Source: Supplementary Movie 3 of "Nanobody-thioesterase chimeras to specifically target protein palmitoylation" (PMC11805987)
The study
Palmitoylation is a reversible lipid modification that anchors proteins to membranes. The authors fuse anti-GFP nanobodies to thioesterases, enzymes that remove palmitate, to act on GFP-tagged proteins. In APT2-LAMA-G97, the thioesterase APT2 is fused to a drug-controlled nanobody designed to release GFP when trimethoprim (TMP) is present and to bind it when TMP is absent.

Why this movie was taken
To follow a tagged substrate live once the drug is removed. HEK293T cells were transiently co-transfected with eGFP-Spry2 (Sprouty-2, a palmitoylated signalling protein) and APT2-LAMA-G97, kept in TMP (10 µM) overnight, then changed to TMP-free medium and imaged immediately at 37 °C. Channels: GFP (eGFP-Spry2) and far-red (NucRed Live 647 nuclear stain); the display colours are not stated, but yellow is presumably GFP and magenta NucRed. Binding of this nanobody can itself alter GFP brightness, so intensity need not reflect protein amount. Single field; the printed clock gives minutes since TMP withdrawal (0 to 70, about 1 min per frame). Scale bar 10 µm.

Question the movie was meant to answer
Does the distribution of eGFP-Spry2 within cells change after TMP withdrawal, and if so how and when?

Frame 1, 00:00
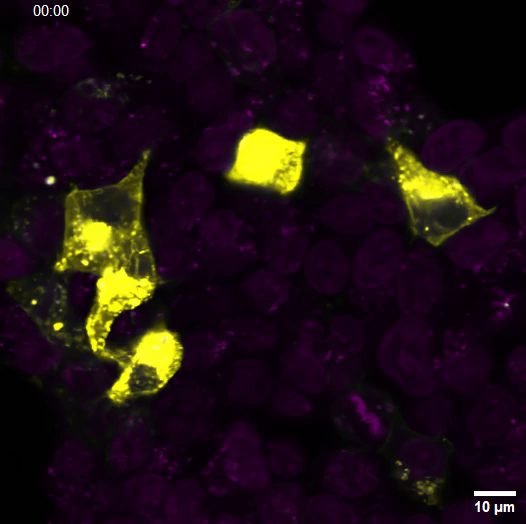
These HEK293T cells are carrying eGFP-Spry2, a regulator of receptor tyrosine kinase signalling that is held on membranes partly by palmitates on its cysteine-rich region. For many such proteins, palmitoyltransferases at the Golgi and other membranes add the lipid, vesicles carry the protein outward, and thioesterases such as APT2 strip it off so the protein can let go. The unseen partner here is APT2-LAMA-G97: with TMP bound, its nanobody should release GFP; as TMP leaves the cells, it should capture eGFP-Spry2 and bring the thioesterase to its palmitates. If palmitate is what keeps Spry2 in place, the protein should move from membranes into the cytosol.

At withdrawal, the expressing cells still hold Spry2 mainly on membranes. In the two flatter cells, it traces the cell edge and protrusions, dots the cytoplasm as probable vesicles, and masses in a dense juxtanuclear pool, plausibly Golgi or recycling endosomes, though no organelle marker confirms this. A large dim region in each is probably the nucleus, largely excluding Spry2. Expression varies widely: the brightest cells are saturated, so they could hide a cytosolic pool, and most NucRed-stained neighbours show little or no GFP, including one with condensed chromosomes aligned in metaphase.

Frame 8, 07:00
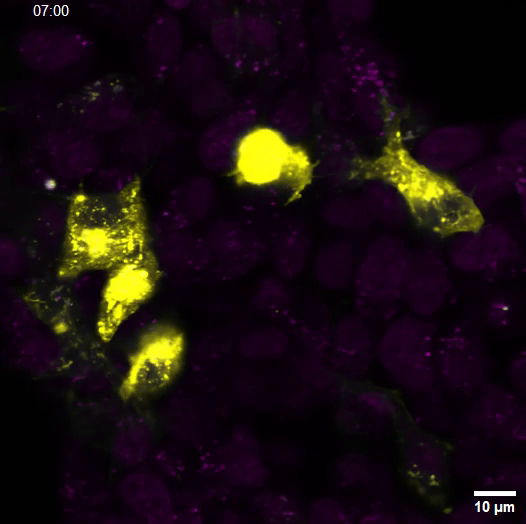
Spry2 shows no clear release in these first minutes: it stays on discrete puncta and in the juxtanuclear pool, with no rise in the signal between them. In the large flat cell on the left the edge looks less distinct and puncta appear across the dim nuclear region within 1 to 4 minutes, some elongated by 7. Endocytosis, or weaker anchoring at the plasma membrane, could produce this, but so could a slice that has dropped toward the substrate, so that vesicles beneath the nucleus and the basal membrane seen face-on replace the cell outline. The drop is the likelier reason, because the NucRed nuclei dim together, the metaphase chromosomes blur and basal fibres appear in the same minutes.

The cells' lower surfaces look active: the right-hand cell shows a blunt, broad edge in place of its pointed corner and branches at its other end, and the central saturated cell shows fine basal projections. Fresh medium or cooling could drive this, independently of thioesterase recruitment. Below the metaphase cell, a neighbour without visible Spry2 shows thread-like condensing chromatin at about 2 to 3 minutes, so it is probably entering mitosis.

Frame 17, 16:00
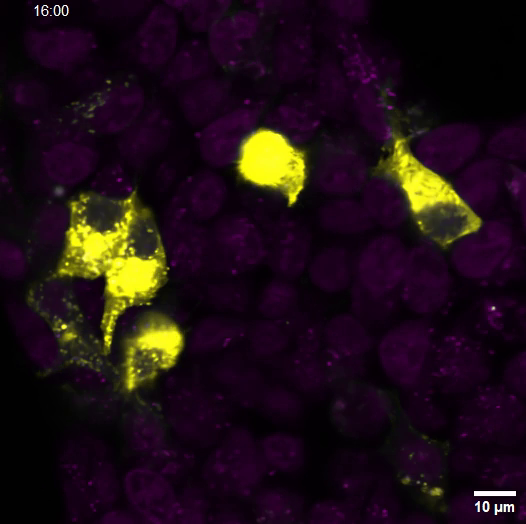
Spry2 is still mainly on vesicles and the juxtanuclear pools, but a smoother signal is starting to fill the cytoplasm between them, a possible first sign of release. It is clearest in the right-hand cell, where discrete puncta give way by 16 minutes to a brighter, more continuous cytoplasm around a sharply dark nucleus; in the large flat cell on the left, the signal between puncta is also modestly brighter than at 5 minutes. If the recruited thioesterase is removing palmitate, freed Spry2 would look like this; bound to the chimera it would probably be too large to enter the nucleus readily, so nuclear exclusion does not argue against release. Nanobody capture could contribute too: an enhancer anti-GFP nanobody brightens EGFP about 1.5-fold in solution (PMC7753935).

The focal plane has probably risen, since NucRed-stained nuclei sharpen across the field and the rounded cell's basal fibres fade, so a thicker cytoplasmic slice could mimic release.

In the left pair, coarse puncta crowd around both nuclei; the lower cell's nucleus comes into view beside its neighbour as its tail narrows.

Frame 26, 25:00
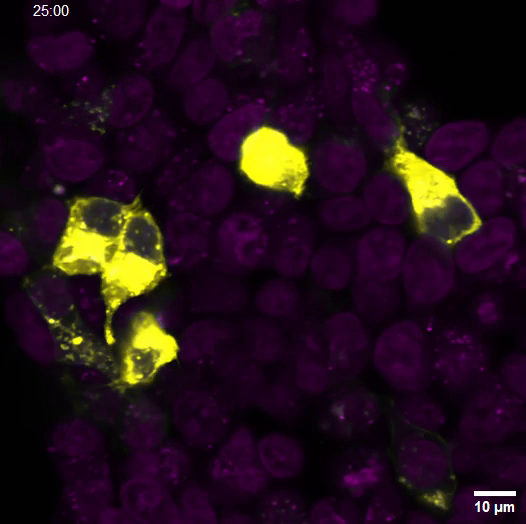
Spry2 now fills the perinuclear cytoplasm of the brightest cells more continuously, but it has not left the membranes. In the left pair, the coarse puncta around both nuclei gradually become fewer as the perinuclear mass spreads and nears saturation, and the right-hand cell shows the same smooth cytoplasm. Depalmitoylated Spry2 entering the cytosol could do this, as could denser packing of vesicles, brighter GFP once the nanobody binds it, or a higher optical slice.

Spry2 still outlines the pair's shared border and the right-hand cell's edge. Where the nucleus presses against that edge, a thin shell of cytoplasm could add to the outline, so the thin rim now visible around the dim cell at lower right, standing clear of its nucleus, is better evidence that some plasma-membrane Spry2 persists. Dimmer cells keep discrete puncta, and nuclei stay dark, so any release is partial or uneven, perhaps reflecting different chimera-to-substrate ratios. The lower left cell's tail meanwhile narrows to a thin, beaded process, suggesting retraction.

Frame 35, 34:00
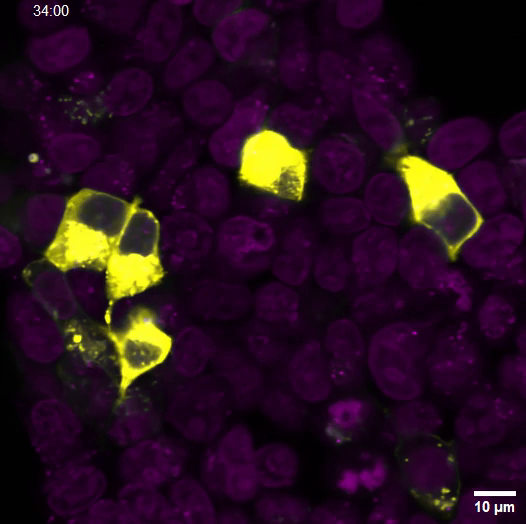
Spry2 now looks at least partly cytosolic, the clearest sign of release so far. In the left pair, resolvable puncta continue to decline gradually, to about a quarter fewer than at 25 minutes, while the signal between them brightens. In the upper cell, that signal forms an even band wider than a plasma-membrane line. If APT2 is removing palmitate, Spry2 escaping vesicles faster than it is re-palmitoylated would look like this. Nanobody binding would also brighten any Spry2 already there. The nuclei stay dark, as expected if Spry2 is bound to the bulky chimera.

The juxtanuclear pools stay dense and granular and cell edges remain outlined. In the dim lower-right cell, which is mostly unsaturated, puncta at one pole become clearly brighter between about 24 and 28 minutes and remain so, which could reflect nanobody capture or gathering vesicles rather than loss to the cytosol. The saturated central cell exposes a dimmer, mottled corner, possibly its nucleus cut near the surface.

A further focal rise probably contributes, since condensed chromosomes, which usually sit high in rounded cells, sharpen, so some vesicles may lie below the slice. The pair's tail also thins to a beaded thread, supporting retraction.

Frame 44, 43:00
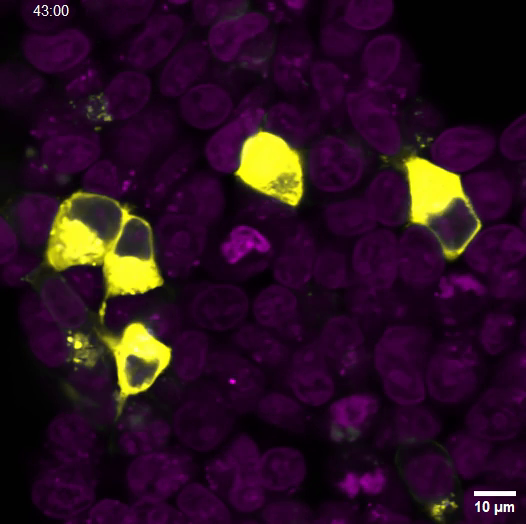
Spry2 appears to keep filling the cytoplasm of the bright cells, though gradually and without leaving the cell edge. In the pair's lower cell and the right-hand cell, the cytoplasm becomes almost uniformly bright, and in the upper cell the signal between puncta is about half as bright again as at 16 minutes. Continued palmitate removal could do this, but so could nanobody-enhanced GFP, and saturation now hides any vesicles in the brightest cells.

An unsaturated weak expresser at the upper left behaves differently: its scattered vesicles draw together beside the nucleus from about 40 minutes and brighten. Spry2 is therefore gathering on perinuclear endomembranes there, as expected if depalmitoylated protein were recaptured at the Golgi, though inward vesicle transport or cell rounding could also do it. The dim lower-right cell keeps its rim and a bright cluster of puncta at one pole.

Focus still complicates this: in the lowest bright cell, spots over the nucleus vanish by about 40 minutes and a blurred lobe sharpens, as expected of a higher slice.

Meanwhile, a cell near the centre without visible Spry2 enters mitosis. Its chromatin condenses into threads from about 36 minutes, then gathers into a compact mass by 42, probably after nuclear-envelope breakdown.

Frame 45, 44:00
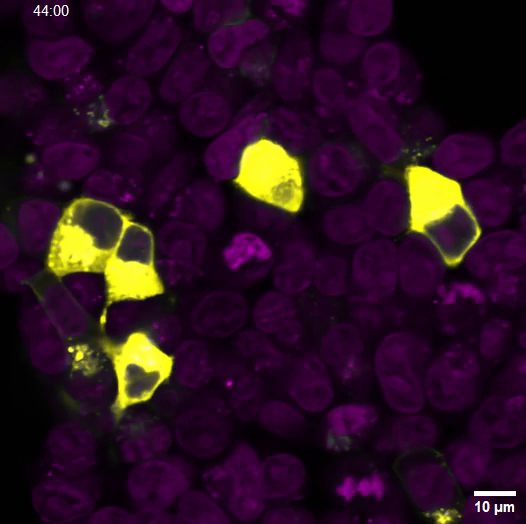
Spry2 does not measurably redistribute in this minute, so release, if it is under way, is slow on this timescale. The upper cell of the left pair gives a clearer view of where the protein sits. A dense juxtanuclear mass lies within a dimmer, fairly smooth cytoplasm, with a few discrete puncta toward the edge and a continuous rim around the dark nucleus. This fits a partly cytosolic pool coexisting with Spry2 still on membranes, although unresolved vesicles could also look smooth. The central cell keeps its dimmer, mottled corner, and the dim lower-right cell keeps its faint rim and polar puncta.

The whole field shifts together and some fine processes blur, so the slightly altered nuclear outlines probably reflect a different slice, not a response to TMP loss; the overall Spry2 signal stays essentially the same.

The mitotic cell near the centre keeps its chromatin in a curved, compact mass, not yet aligned into a plate.

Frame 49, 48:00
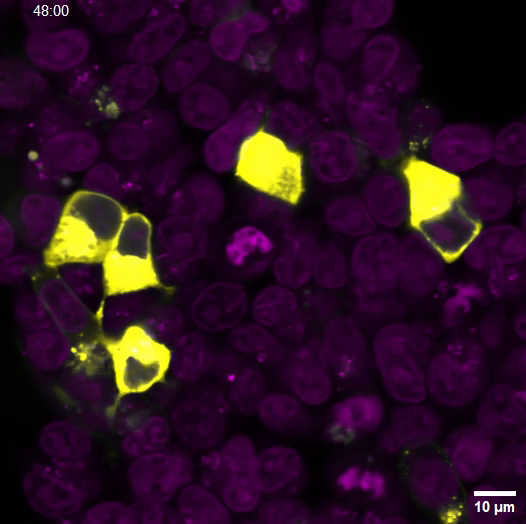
Spry2 stays divided between a dense juxtanuclear pool, a smoother cytoplasm and the cell edge in the bright cells, with no clear further release over these four minutes. In the upper cell of the left pair, the few puncta near the edge become less distinct by 48 minutes. This fits vesicles losing Spry2, but they vary from frame to frame. Rims persist in both cells of the pair and in the right-hand cell, so some Spry2 may remain membrane-associated, through residual palmitate, re-palmitoylation or other lipid or protein contacts. The dim lower-right cell also keeps vesicle-like puncta at its pole and along its edge.

The upper-left weak expresser packs its vesicles into a tighter juxtanuclear cluster, so net movement there is inward rather than into the cytosol. The central cell's corner again looks mottled, with no lasting change.

The mitotic cell near the centre keeps its curved chromatin mass, probably a prometaphase arrangement still lacking full chromosome alignment. The lower mitotic cell's chromosomes lie in two lobes joined side by side, as they have since about 28 minutes, so this is not anaphase separation.

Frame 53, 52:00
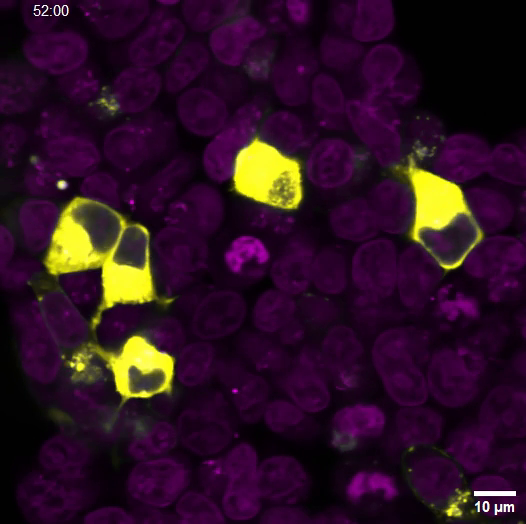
Spry2 keeps its mixed distribution, with no clear further release. In the left pair and the right-hand cell it still fills the cytoplasm and lines the cell edge, and brief spots along the smaller cell's rim come and go between frames. The dim lower-right cell argues most clearly against complete release: it still has a dotted rim and a broader cluster of polar puncta at 52 minutes, about twice as bright as at withdrawal. Palmitate removal may be balanced by re-palmitoylation, or this cell may have little chimera, although brightening from nanobody binding would argue that some is present.

In the right-hand cell and the lowest bright cell, the Spry2-rich mass now sits in a notch in the nucleus. Golgi and centrosomes often occupy such notches, so some of this pool may be Golgi-associated, though a changed slice could also expose it.

The pair's beaded tail stays connected and looks thicker at 52 minutes, so steady retraction is less certain. The central mitotic cell's chromatin remains curved and unaligned, and the lower mitotic cell's two lobes now form a single arched band. Just above that cell, the compact chromatin of another mitotic neighbour has become broader and fainter relative to interphase nuclei, as expected of mitotic exit, although no anaphase was seen.

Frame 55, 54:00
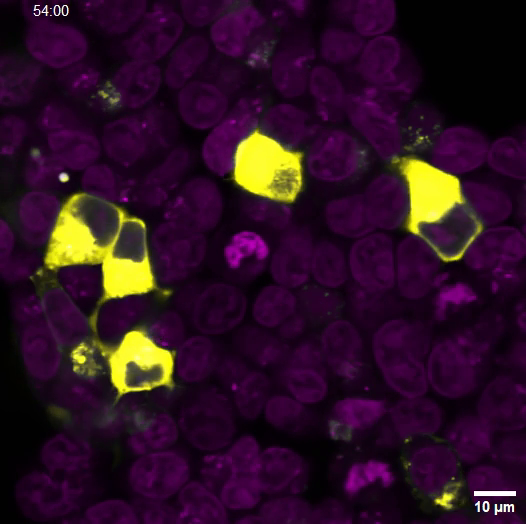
Spry2 shows no clear further release over these two minutes, so in the brightest cells its mixed distribution may be nearing a slow balance between palmitate removal and re-attachment, although saturation would hide small changes. Spry2 still fills the cytoplasm and lines the edges of the left pair and right-hand cell. Nuclei stay dark, and the central cell's mottled corner is only less crisp.

The weak expressers best show what has not been released. Beside the lowest bright cell, a dim cell's clustered Spry2 looks partly ring-like at 54 minutes. Enlarged endosomes coated with Spry2 could do this, but so could small vesicles packed around an unlabelled centre, and no marker separates them. The lower-right cell's dotted rim grows fainter as its polar puncta merge, but a small focal shift could do both.

The central mitotic cell's chromatin remains curved and unaligned about 12 minutes after compacting, consistent with continuing prometaphase. The lower mitotic cell's chromosomes stay in one mass, with no sign of anaphase.

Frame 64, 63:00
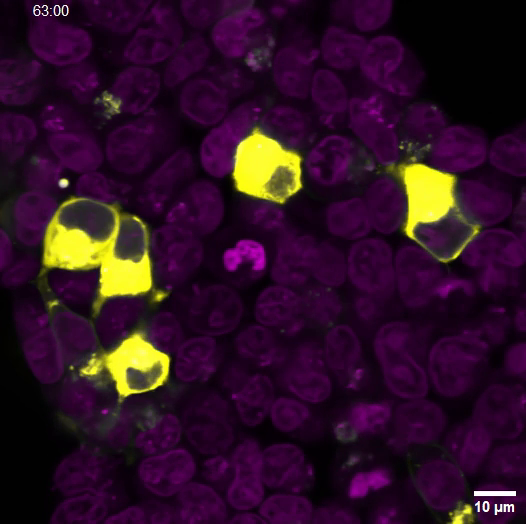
Spry2 remains divided between membranes and a smooth cytoplasmic signal in the bright cells, with no clear net release. In the upper cell of the left pair, the granular cytoplasm becomes a more compact, smooth-edged mass beside a rounder nuclear profile. Spry2 leaving vesicles could contribute, but the enlarged nucleus points to a different slice or cell movement. A thin edge still surrounds dimmer cytoplasm, so membrane-associated Spry2 probably persists after an hour without TMP.

In the upper-left weak expresser, the compact juxtanuclear cluster keeps brightening without saturating, so the redistribution has not stopped in every cell, or nanobody capture is still increasing. In the lower-right cell, the rim changes from dotted to thin and nearly continuous while the polar cluster stays bright. Its edge vesicles may have moved, lost Spry2 or left focus. The ring-like pattern in the other weak expresser also disappears, so enlarged endosomes remain unproven.

The central cell's dim corner now looks smooth and oval, as expected of a nucleus cut through its middle.

The central mitotic cell keeps a horseshoe of chromatin some 21 minutes after compaction, consistent with prolonged prometaphase; the lower mitotic mass becomes more compact without separating.

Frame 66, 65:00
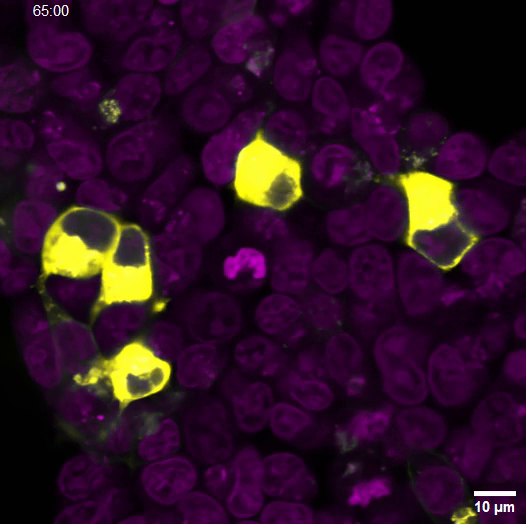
Spry2 still shows no clear net release from membranes. The left pair and right-hand cell keep their rims, and spots along the smaller paired cell's edge vary from frame to frame. In the upper paired cell, the dense juxtanuclear mass again stands apart from dimmer cytoplasm, so its smooth edge at 63 minutes was not a lasting change.

The weak expressers give the clearest evidence of retention. The upper-left one holds almost all its visible Spry2 in one juxtanuclear cluster. Partly ring-like profiles return in the cell beside the lowest bright one, and the part of the lower-right cell's polar cluster still in view also looks partly hollow; enlarged endosomes or vesicles packed around an unlabelled centre could do this, and the pattern's absence at 63 minutes was probably focal. The whole field shifts and nuclear profiles change, consistent with a different slice; the lowest bright cell's notched nucleus now appears nearly divided by a Spry2-rich bridge, probably a deeper fold rather than fragmentation.

The central mitotic cell keeps its chromatin horseshoe, still without an aligned plate, and the lower cell's chromosomes show no anaphase separation. Another nucleus, between the central saturated cell and the right-hand cell, is condensing into coarse chromatin blocks, so a further cell is probably entering mitosis.

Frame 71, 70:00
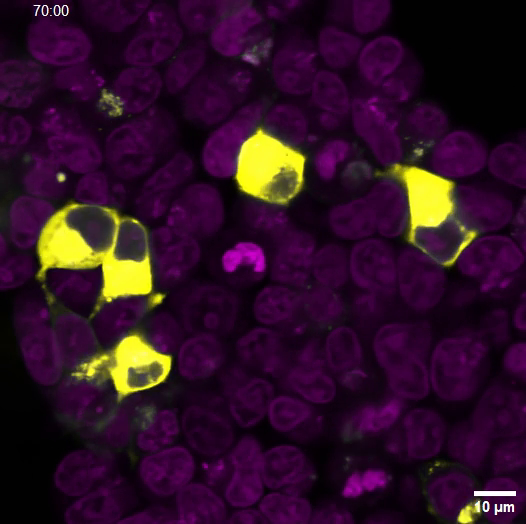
Spry2 ends this 70-minute recording in a mixed state: the bright cells have smoother cytoplasmic signal than at withdrawal, but still dense juxtanuclear pools, edge rims and vesicles. That smoothing came mainly between about 16 and 43 minutes, then slowed. The weak expressers changed later and inward: the upper-left one gathered scattered vesicles into a compact juxtanuclear cluster after 40 minutes, and its signal rose about fourfold between 16 and 65 minutes. APT2 removing palmitate, followed by recapture on perinuclear membranes, fits both, and nanobody binding would explain part of the brightening, but focal drift and saturation mean this field alone cannot establish the timing or extent of release.

In these last minutes the upper paired cell keeps its dense mass within dimmer cytoplasm, and rims persist in both paired cells and the right-hand cell. The dim lower-right cell again shows puncta at the end opposite its bright cluster from about 67 minutes, so its Spry2 is still vesicular, either moved or newly in focus.

The lowest bright cell's nucleus is continuous around its notch again, supporting a fold. The central mitotic chromatin stays arched about 28 minutes after compacting, suggesting delayed alignment, and the lower chromosome mass has not separated. The nucleus between the central saturated cell and the right-hand cell has collapsed into a compact chromatin mass, so that cell has entered mitosis too.

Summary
Spry2 is held on membranes partly by palmitate. With TMP removed, APT2-LAMA-G97 should capture eGFP-Spry2 and let APT2 strip that palmitate, freeing Spry2 unless palmitoyltransferases re-attach it. At 0 minutes, Spry2 lined cell edges and protrusions, dotted the cytoplasm as probable vesicles, and formed dense juxtanuclear pools. In the first minutes the slice dropped toward the cells' base, then rose, so early changes are mostly optical. In bright cells, resolvable puncta declined gradually to about 44 minutes while the signal between them rose, roughly doubling in the upper cell of the left pair between 5 and 45 minutes. In unsaturated weak expressers, Spry2 instead concentrated: the upper-left cell's scattered vesicles gathered into one juxtanuclear cluster between about 40 and 50 minutes and brightened to 65, and the lower-right cell's polar cluster also brightened. Edge rims persisted and nuclei stayed dark. Flatter expressing cells became more compact, and neighbours without visible Spry2 went on entering mitosis, so the culture kept cycling.

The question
The movie answers it partly. Spry2 does redistribute, from scattered puncta toward smoother cytoplasm in bright cells (compare 5, 25 and 44 minutes in the left pair and right-hand cell) and toward compact juxtanuclear clusters in weak expressers (compare 16, 34, 49 and 65 minutes in the upper-left cell). The shift builds from about 16 minutes and is mostly complete by 50, though weak cells still brighten afterwards. It is not a complete release: the lower-right cell's rim stands clear of its nucleus, so some plasma-membrane Spry2 remains, and dense perinuclear pools persist. In bright cells a thin cytoplasmic shell around the nucleus could contribute to the rim. Two other fields from the same experiment show similar rounding, brightening and perinuclear clustering, but none is a TMP-maintained or catalytically dead APT2 control, so the change cannot be assigned to APT2. Nanobody binding itself brightens GFP, so rising signal may report capture rather than movement; NucRed also doubles, from continued staining or a better slice, so the optical share is unknown.

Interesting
Weak expressers gather Spry2 beside the nucleus instead of losing it to the cytosol. In other systems, depalmitoylation can move a protein inward (N-Ras with the depalmitoylase ABHD17A, PMC4755737) or fail to release it from membranes (NMNAT2, PMC4239634). Recapture by Golgi palmitoyltransferases, or inward vesicle transport as cells round, could explain this. Confidence is moderate to high for clustering, low for cause. Add Golgi, Rab5, Rab7 and Rab11 markers, a palmitoyltransferase inhibitor, and dead APT2.

The weak cells' brightening may be the most direct sign here of nanobody capture; if so, low chimera does not explain their retained clusters. An enhancer nanobody raises EGFP fluorescence only about 1.5-fold in solution and 2.5-fold on model membranes (PMC7753935), so the roughly fourfold rise in the upper-left cell probably also reflects vesicle packing or focus. Confidence is low to moderate. Tag the chimera separately and repeat at unsaturated gain with z-stacks.

The central mitotic cell keeps arched, unaligned chromatin for about 28 minutes after compacting, and the lower one shows a mass of condensed chromosomes without anaphase from about 25 to 70 minutes. Because Spry2 is not visible in either, DNA-dye or light stress is a plausible cause, though a tilted plate is possible. A third cell, just above the lower one, appears to decondense its chromatin, so any block is not universal. Confidence in delay is low to moderate for the central cell and moderate for the lower one. Compare mitotic timing with and without NucRed, at lower light.

